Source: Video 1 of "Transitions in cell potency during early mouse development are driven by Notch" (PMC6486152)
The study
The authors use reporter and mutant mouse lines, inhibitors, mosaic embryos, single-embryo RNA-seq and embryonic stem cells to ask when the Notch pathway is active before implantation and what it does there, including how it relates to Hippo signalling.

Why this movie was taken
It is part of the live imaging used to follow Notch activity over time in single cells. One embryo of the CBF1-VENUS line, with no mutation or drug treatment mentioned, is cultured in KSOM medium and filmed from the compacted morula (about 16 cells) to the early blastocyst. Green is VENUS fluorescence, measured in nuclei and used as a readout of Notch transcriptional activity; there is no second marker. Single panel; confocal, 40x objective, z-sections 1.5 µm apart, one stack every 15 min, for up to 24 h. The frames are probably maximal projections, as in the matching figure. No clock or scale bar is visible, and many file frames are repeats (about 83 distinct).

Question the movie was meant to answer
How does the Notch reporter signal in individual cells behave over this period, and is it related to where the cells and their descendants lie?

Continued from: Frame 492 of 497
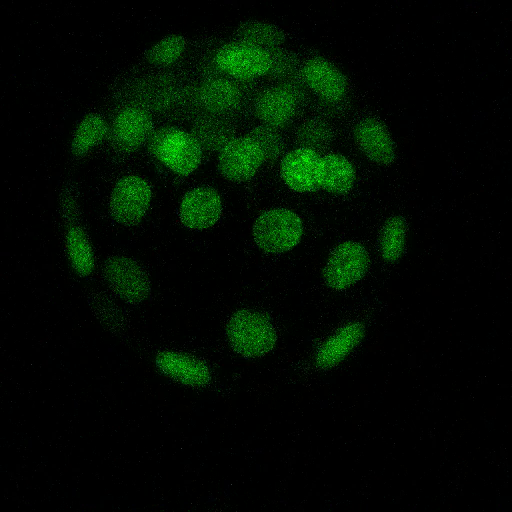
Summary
Notch couples contact between blastomeres to transcription: a neighbour's ligand releases the receptor's intracellular domain, which joins CBF1 in the nucleus. The H2B-VENUS reporter accumulates this output and is passed on at division. At the start, about 15 interphase nuclei already carry unequal VENUS. Blastomeres enter the 16-to-32-cell round at about 2.7 h, one or a few at a time, and the last clear mitosis of that round is at about 7.5 h. A nucleus-poor gap opens from about 11 h and widens to 12.75 h, very probably a blastocoel filling as outer cells pump in sodium and water follows. It seems to collapse partly at about 13 h, when the embryo's projected area drops by about 18% in 15 minutes, then re-expands. The next division wave starts at 13-14 h, about 10.5 h after the first, and its last seen division, a deep one, completes around 20 h. By 20.5 h, flattened nuclei surround the probable cavity and crowded nuclei lie at the opposite side, as expected for trophectoderm around an early blastocyst's inner cell mass.

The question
Partly. Across the whole embryo, projected VENUS rises about 2.4-fold, while typical nuclear brightness rises only slightly despite two division rounds. It differs between cells from frame 1 and daughters inherit it: the bright central cell's descendants stay fairly bright (324-354). The ranking holds over short stretches (462-492) but not across the early turn. By 66, the first brightest nucleus has probably faded about fourfold while an opposite one doubled, best explained by depth. Brief flashes track chromosome packing, so I saw no convincing case of one cell switching Notch on or off. At 492, most cavity-lining nuclei are about 1.5 times as bright as the deep crowded ones, suggesting more accumulated output in trophectoderm-like cells; earlier work with the published H2B-Venus line saw no signal in the E3.5-E4.5 inner cell mass (PMC3663770). But outer nuclei over the crowded pole are nearly as bright as lining ones, and depth could dim deep cells. Early Notch output predicting descendant position is not shown. The companion reconstruction, probably of this embryo because the two turn together in time, shows one marked cell's descendants spread from the cluster toward the cavity wall, but it has no colour legend or VENUS values. Depth-corrected three-dimensional lineage tracking is needed.

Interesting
1. Reporter synthesis apparently continues. Total signal more than doubles (frames 1 to 492) although division only shares out inherited H2B-VENUS. Moderately confident; less overlap as the embryo spreads, depth and delayed fluorophore maturation could contribute. Test with depth-corrected total VENUS per cell, Notch inhibition between divisions, or a short-lived reporter.

2. The probable collapse (312) coincides with a cavity-margin cell entering prophase, just before the division wave. Mitotic rounding might loosen the outer epithelium, or pressure changes might influence division. Low confidence from one event. Test by imaging junctions, cavity volume and chromosomes in many embryos, delaying mitosis or draining the cavity.

3. The bright central cell divides early in the second wave (324), whereas a dim, deep cell divides about 6 h later (486). Inner cells may cycle more slowly, or Notch output may affect timing. Low confidence, since an initially undivided peripheral cell was bright yet late in the first round. Test by tracking cycle length in mosaic Notch mutants.

